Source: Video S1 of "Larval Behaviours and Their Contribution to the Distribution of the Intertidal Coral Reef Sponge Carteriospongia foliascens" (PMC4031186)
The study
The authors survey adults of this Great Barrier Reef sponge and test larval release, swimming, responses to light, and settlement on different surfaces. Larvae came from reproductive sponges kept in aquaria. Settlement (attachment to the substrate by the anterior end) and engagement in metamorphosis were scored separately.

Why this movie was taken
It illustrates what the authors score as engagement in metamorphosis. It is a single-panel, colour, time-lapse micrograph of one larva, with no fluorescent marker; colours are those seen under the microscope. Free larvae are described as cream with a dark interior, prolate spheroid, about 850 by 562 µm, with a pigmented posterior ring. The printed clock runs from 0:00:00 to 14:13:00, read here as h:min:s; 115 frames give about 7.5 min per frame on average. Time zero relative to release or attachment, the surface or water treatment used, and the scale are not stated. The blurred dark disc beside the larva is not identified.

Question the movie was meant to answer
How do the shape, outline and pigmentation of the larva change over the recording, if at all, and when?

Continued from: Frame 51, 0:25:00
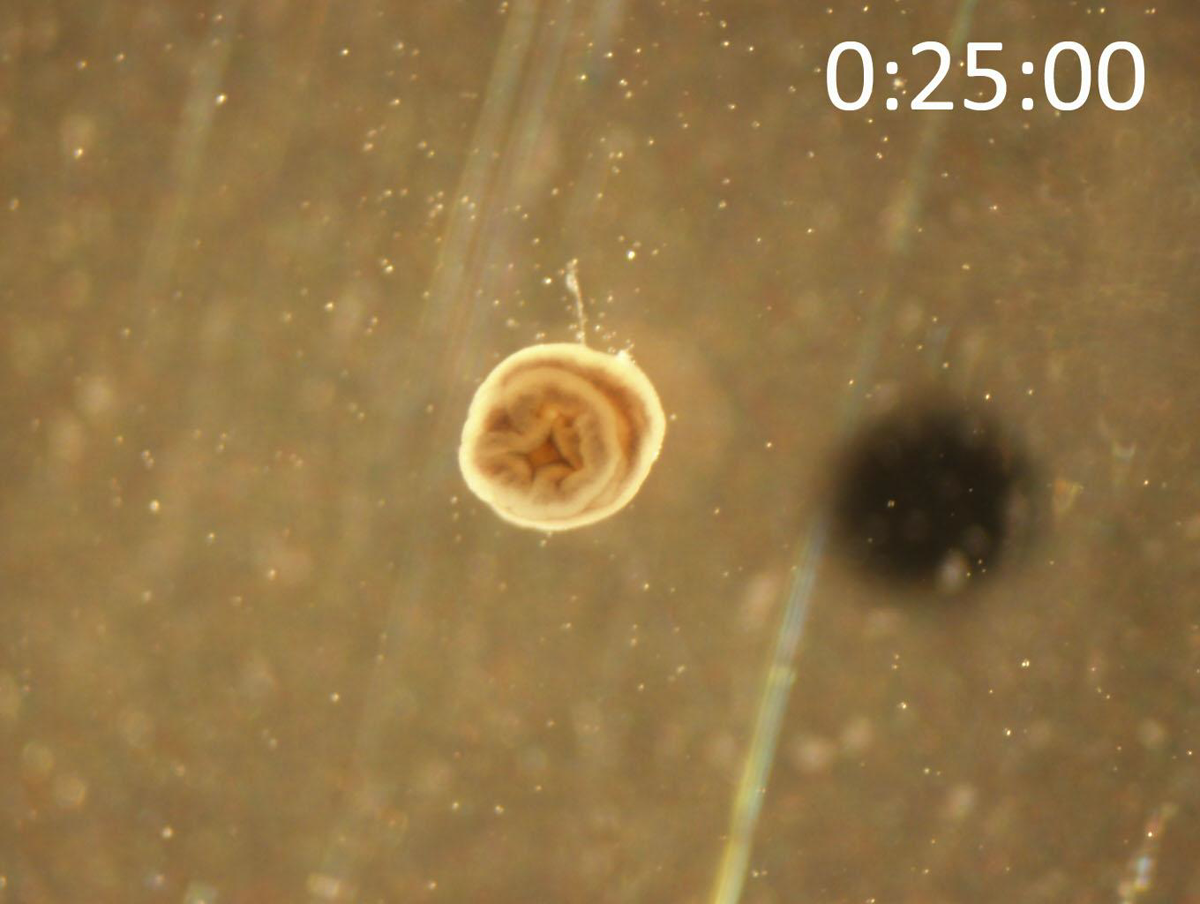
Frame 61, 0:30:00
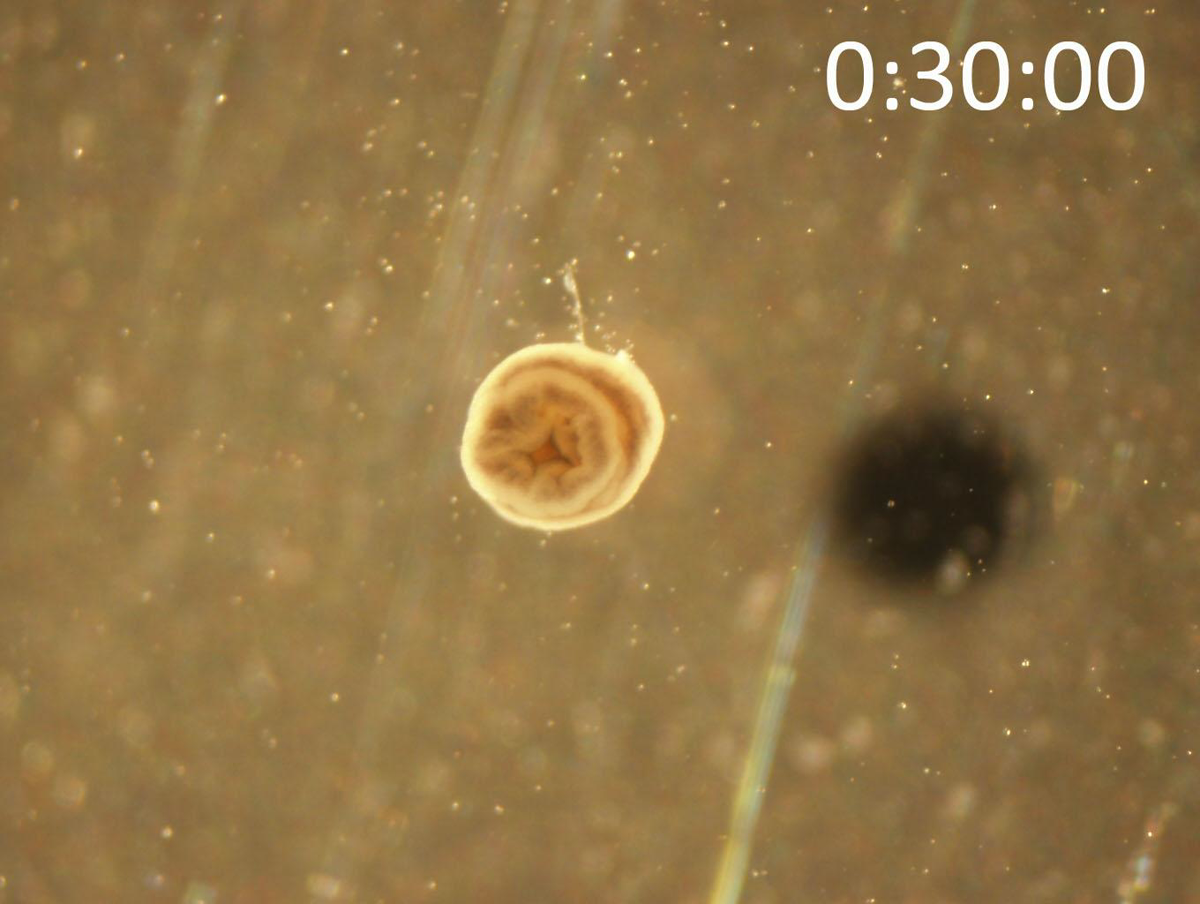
The folded larva keeps changing shape only slowly: over five minutes the same ridges persist around the pinched central star, and the brown crescent and footprint keep their places among the debris. The pace is much the same as in the six minutes before 0:24:30, so the fast folding had already ended by about 18 minutes and no new pause begins here. The folds look like a held state that is being gradually adjusted, and not a passing contraction.

The star draws in by roughly a seventh and the ridges around it look softer and less separate, while the outline becomes slightly smoother. Neighbouring folds may be pressing together or the surface layer may be settling onto the tissue beneath, though small focus changes could soften some edges. The body probably is near a balance between surface tension, resistance from the inner cells and adhesion at the base. Any cell migration or change of fate inside could continue unseen. The rim still shows no net spreading, and pigment loss is not evident.

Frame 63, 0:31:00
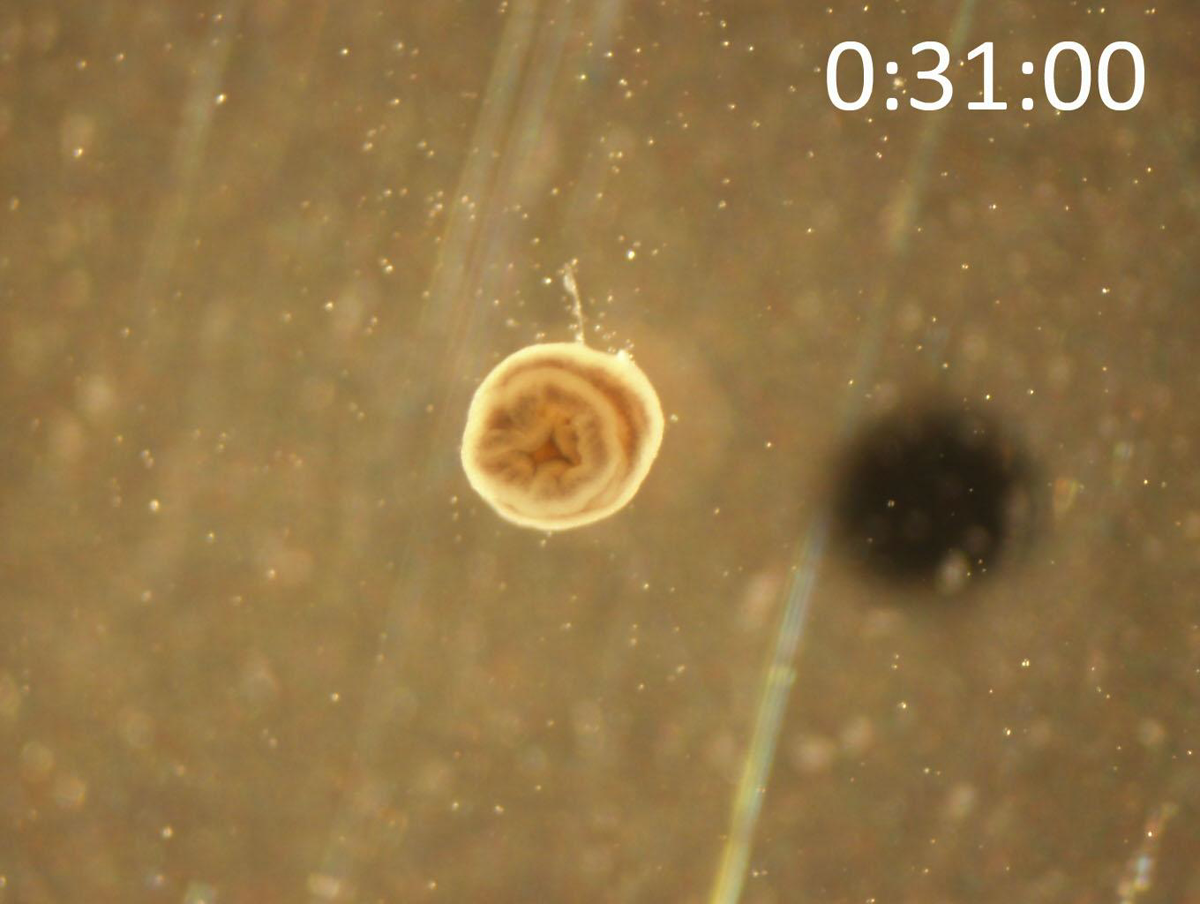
The larva holds its folded state for another minute: the ridges, the pinched star, the brown crescent and the outline all keep their shape and place. The balance between surface tension, internal resistance and basal adhesion suggested earlier is therefore still holding, with no new spreading and no visible pigment dispersal. One minute is too short to reveal slow cell migration or changes of fate inside.

Midway through, another pale, elongated body, probably a swimming larva stretched by motion blur, passes close by and is gone within 30 seconds. The settled larva neither shifts nor refolds, so any water movement from the passage was too weak to dislodge it or leave a visible response, as expected of a firmly attached animal. The visitor's shadow again lies at about the same offset as the dark disc, supporting the reading that the disc is this larva's own shadow. Its siblings, if that is what they are, are still swimming while this one metamorphoses.

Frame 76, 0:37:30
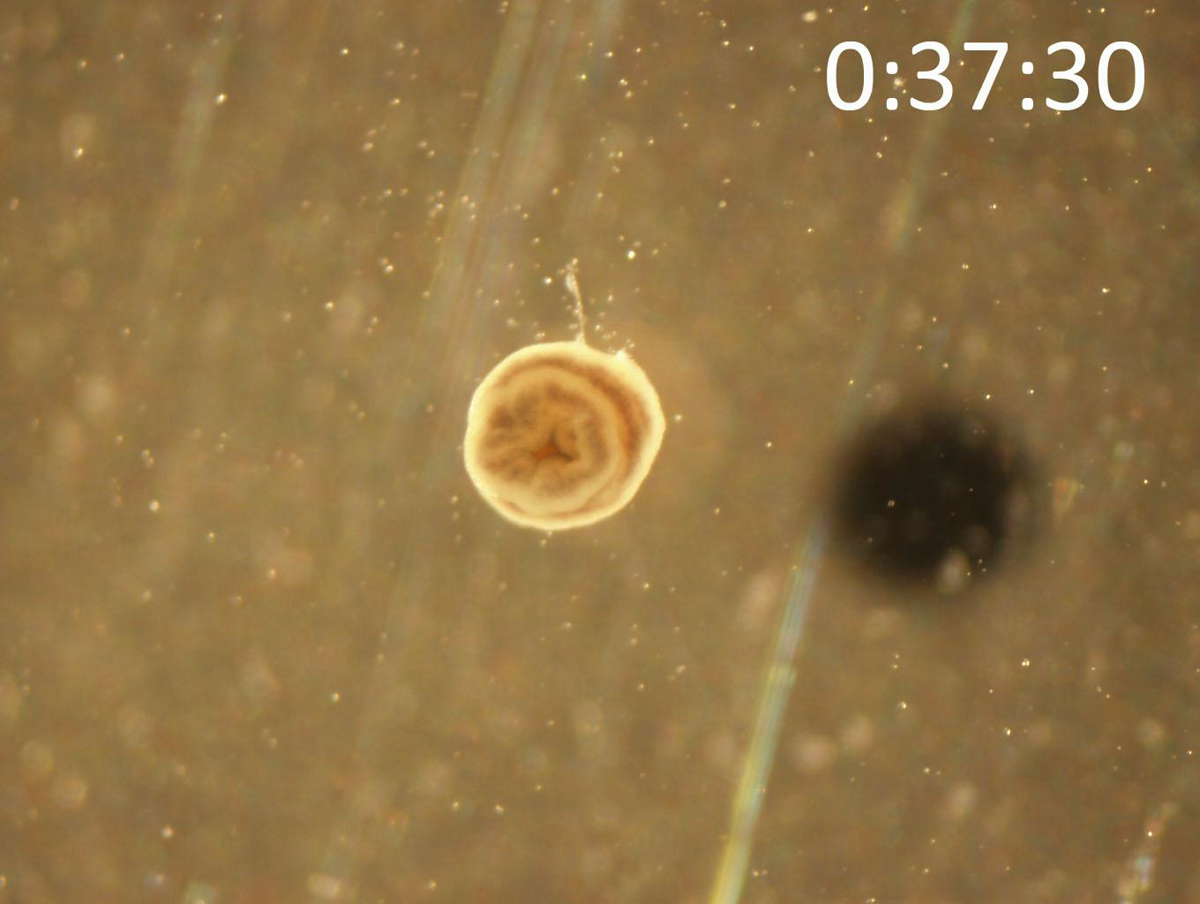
The larva keeps slowly reworking its folded posterior cap, at much the same pace as in the preceding minutes. Over six and a half minutes, the curled lobes between the central star and the brown crescent lose their separate outlines and blend into a smoother, curved ridge. On the opposite side, the furrows stay but become finer and softer-edged. The star itself narrows gradually, with no sudden contraction or rebound.

Neighbouring folds are probably pressing together, or the surface layer is shortening and taking up its slack as the centre draws in. Merging of the cell layers is possible, but a surface view cannot show it, and a slight focus change could soften some edges. The base remains anchored, and the outline is nearly constant, so this is local reshaping without net spreading. The ring's pigmented cells can no longer be told apart from furrow shadow; dark material persists at the centre, so pigment loss is still not shown.

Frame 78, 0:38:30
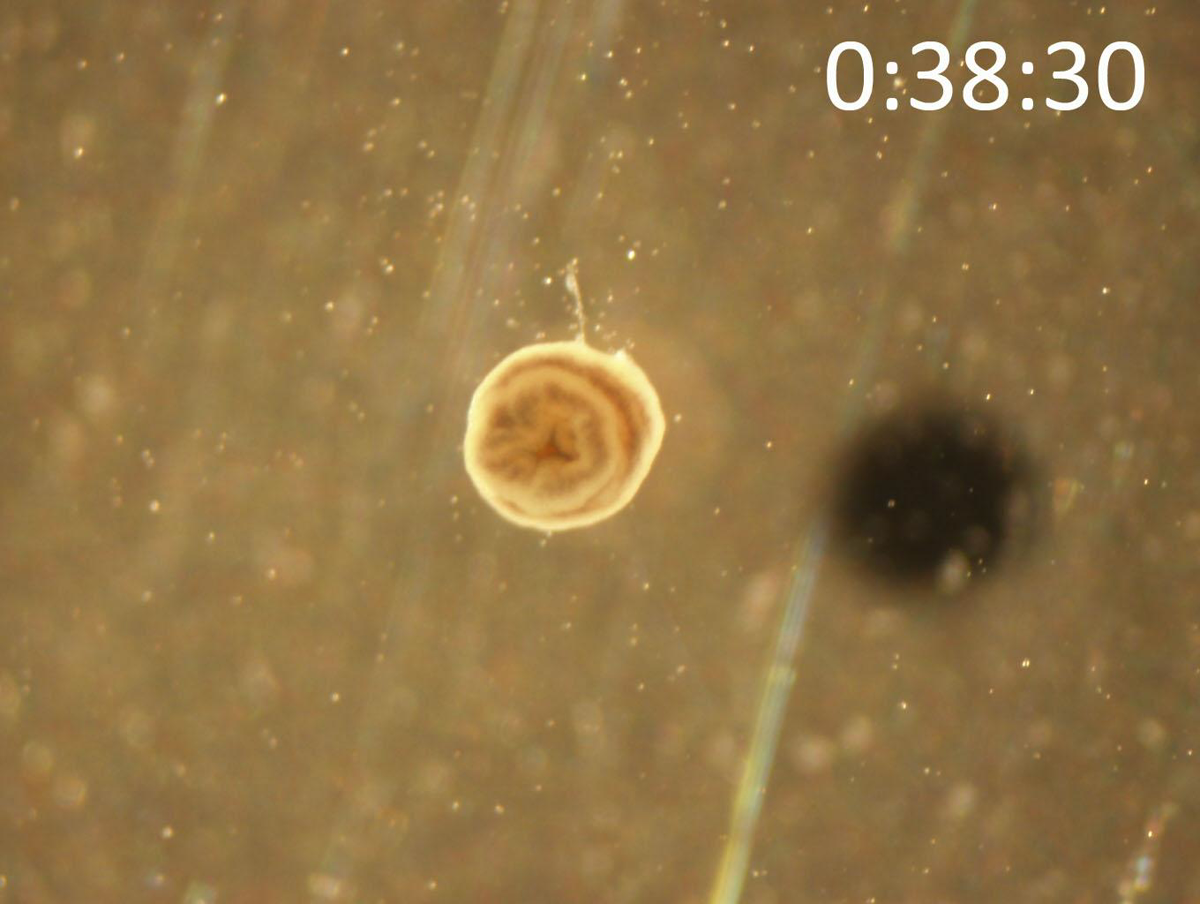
The larva holds its folded form for this minute: the pinched centre, the blended curved ridge, the finer furrows opposite and the anchored outline are all unchanged. The slow reworking of the previous minutes is therefore too gradual to show here. That fits gradual settling of the surface layer onto the inner tissue better than rapid contractions, though migration of inner cells would stay hidden.

Halfway through, a pale, elongated body with a darker interior passes just beyond the larva's margin and is gone within 30 seconds. It matches the description of a free larva and is probably a swimming sibling, its length exaggerated by motion blur. Neither the settled larva nor the fine, particle-laden strand at its edge moves afterwards. The strand may be mucus or trapped debris stuck to the substrate, and its stillness suggests that the swimmer stirred little water at this level, so this passage is only a weak test of attachment.

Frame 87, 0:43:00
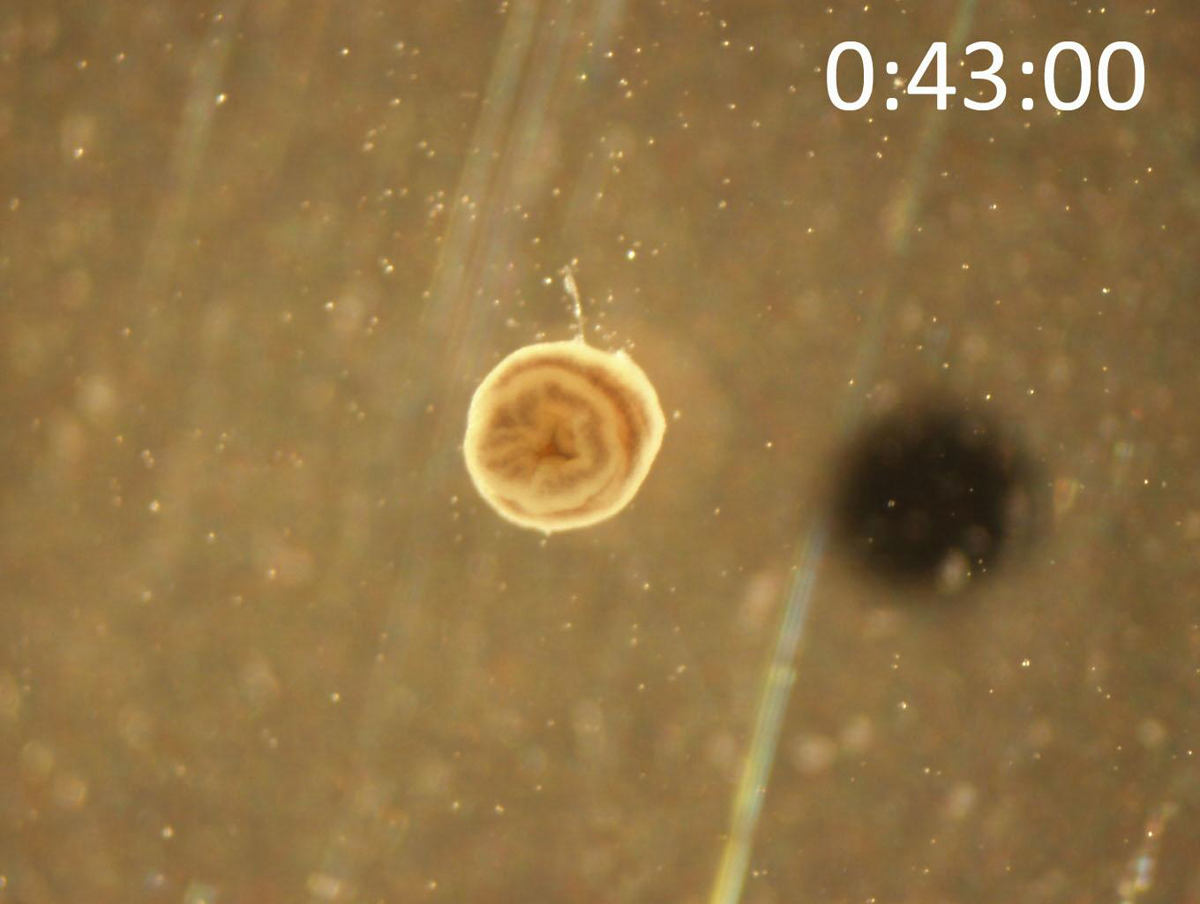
The larva keeps settling slowly within a fixed footprint, with no new contraction, collapse or spreading over these four and a half minutes. The pinched centre stays put, but the furrows around it soften slightly, and the smooth curved ridge beside the brown crescent becomes a little more angular. The margin next to that crescent also draws into a slightly clearer corner, while the rest of the outline and the attached strand hold their places.

These small changes build gradually, which fits uneven tension being passed through the surface layer to a firmly adhering base, probably as the layer adjusts to the tissue beneath. The corner could instead be a local point of adhesion or the start of cell crawling, but without an advancing rim neither is shown. Slight focus change could account for some furrow softening. Dark material remains at the centre, and a separate greyish, grainy zone now forms a broken loop around it on the folded surface, continuing the patches first seen on the lobes. Whether that loop is pigment, inner cells or shading cannot yet be told.

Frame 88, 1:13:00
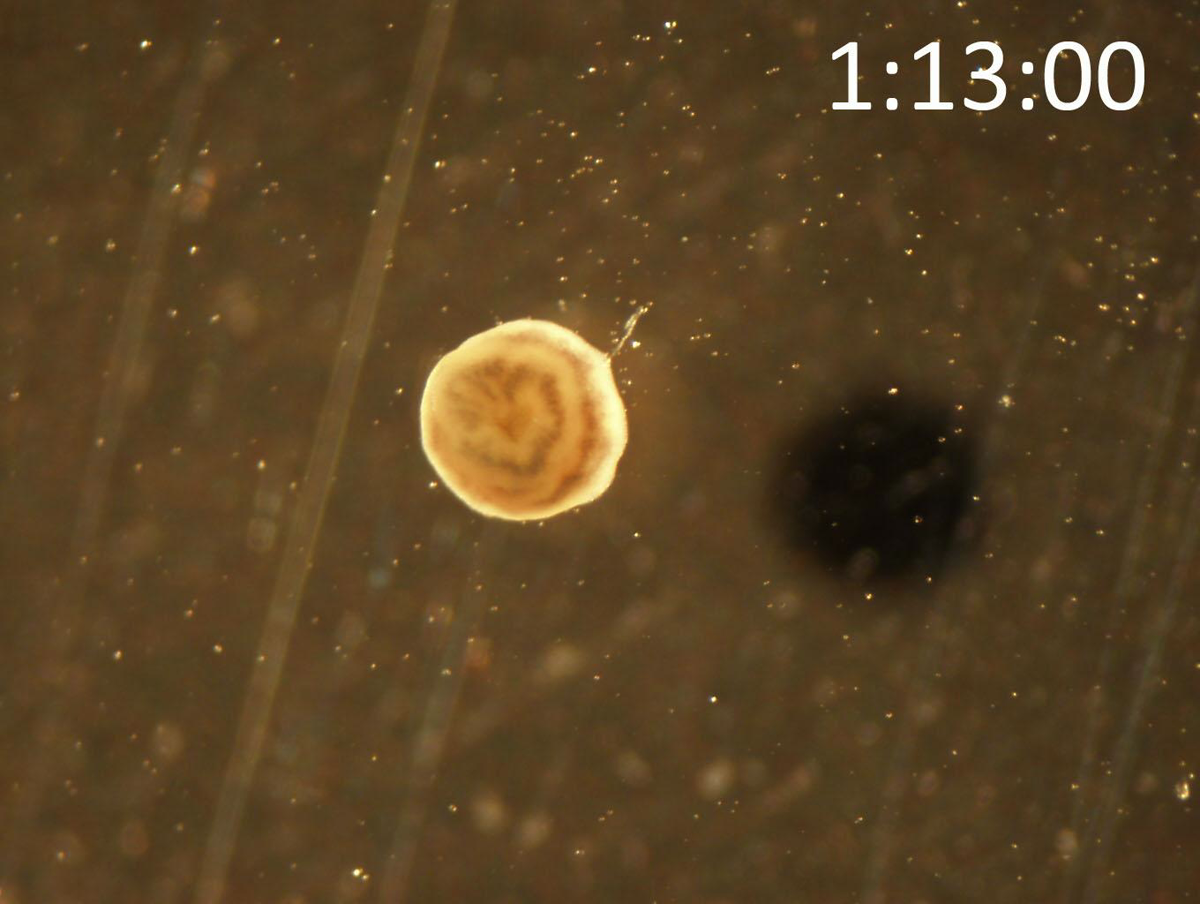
The larva's surface is relaxing and flattening as metamorphosis continues. Over 30 minutes the deep central pit becomes shallow and pale, and the surrounding ridges lose relief. The surface layer has probably taken up its slack, or inner cells have moved back beneath it. With no views in between, I cannot tell when this happened.

A grainy, broken dark band loops around the paler centre, with short streaks radiating to one side. Once the rotation of the dish is allowed for, it lies where the greyish loop already lay at 0:43, outside the central star, so it is not newly formed. Its persistence through flattening and new lighting suggests real pigmented cells or granules more than furrow shadow. They could be ring cells that moved outward during folding, or interior cells seen through thin tissue. The star's own dark border is no longer distinct, either hidden as the pit closed or lost.

Spreading has resumed: the outline is about 6% wider, and its pale margin is broader and gently scalloped, perhaps from early, uneven cell crawling. Larva, strand and debris have turned together by about 44 degrees, so the dish rotated and attachment holds. The dark disc kept its offset, as this larva's shadow should.

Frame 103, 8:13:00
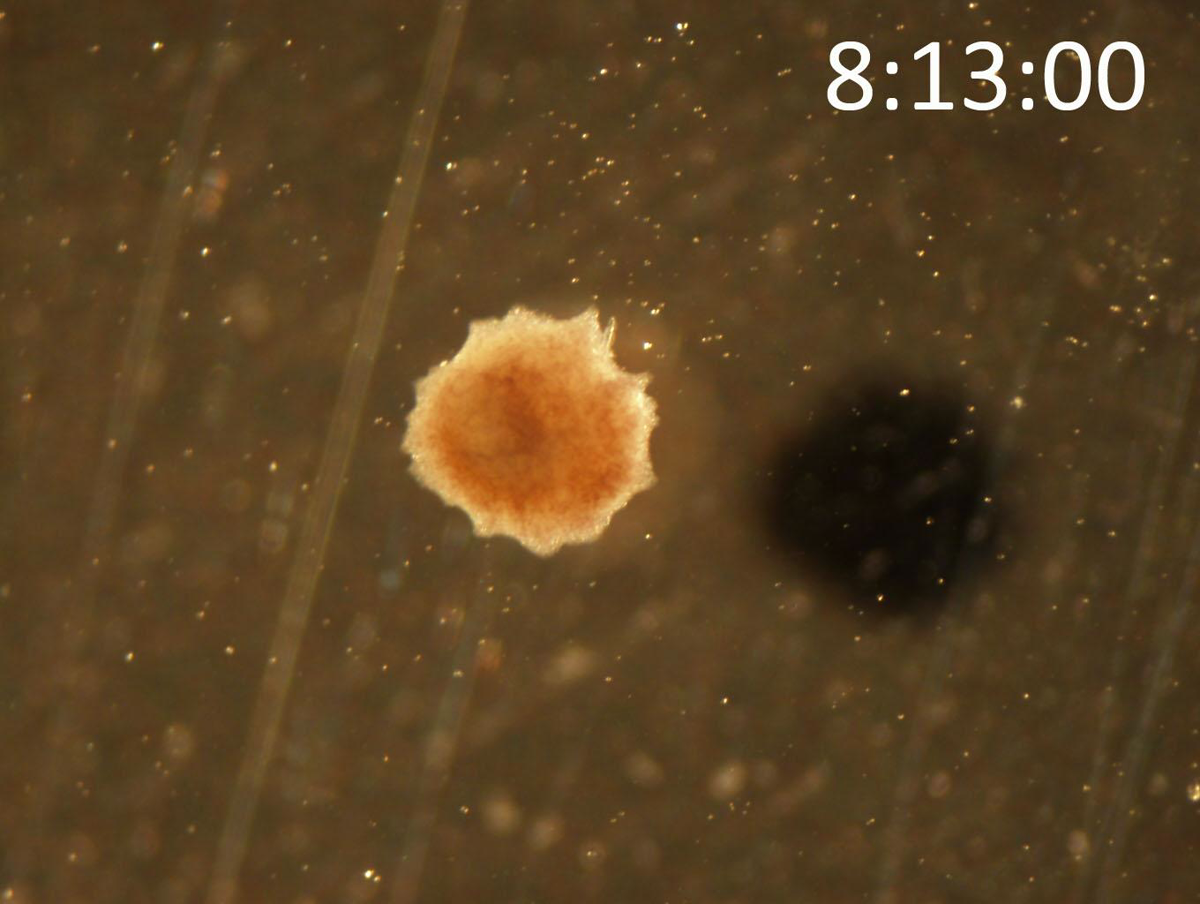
The larva has lost its layered larval body plan and become a flat disc, whose margin first advances and then partly pulls back. By 3:13 the body is about a fifth wider, with a broad, pale, grainy margin. It then gives up about a tenth of its area by 5:13 and regains less than half of that by 8:13. From about 3:43, as the retreat begins, the margin becomes pointed on several sides, with concave edges between the points. Almost nowhere do these points pass the earlier edge, so they are probably places where marginal cells kept their grip while tension drew the tissue between them inward, and not new outgrowths. The dark disc widens and narrows with the body, confirming it as the shadow.

Internal reorganisation is slower. The grainy inner band and outer brown crescent remain visible at 4:43, blur by 6:13 and are nearly gone at 7:13. By 8:13 a diffuse orange-brown interior with one darker, off-centre patch replaces them. Inner and surface cells are probably migrating and intermixing; in Amphimedon, surviving larval surface cells can become migratory archeocytes during this remodelling (PMC4021757). The pigment may be dispersed, buried or broken down; the view cannot separate these.

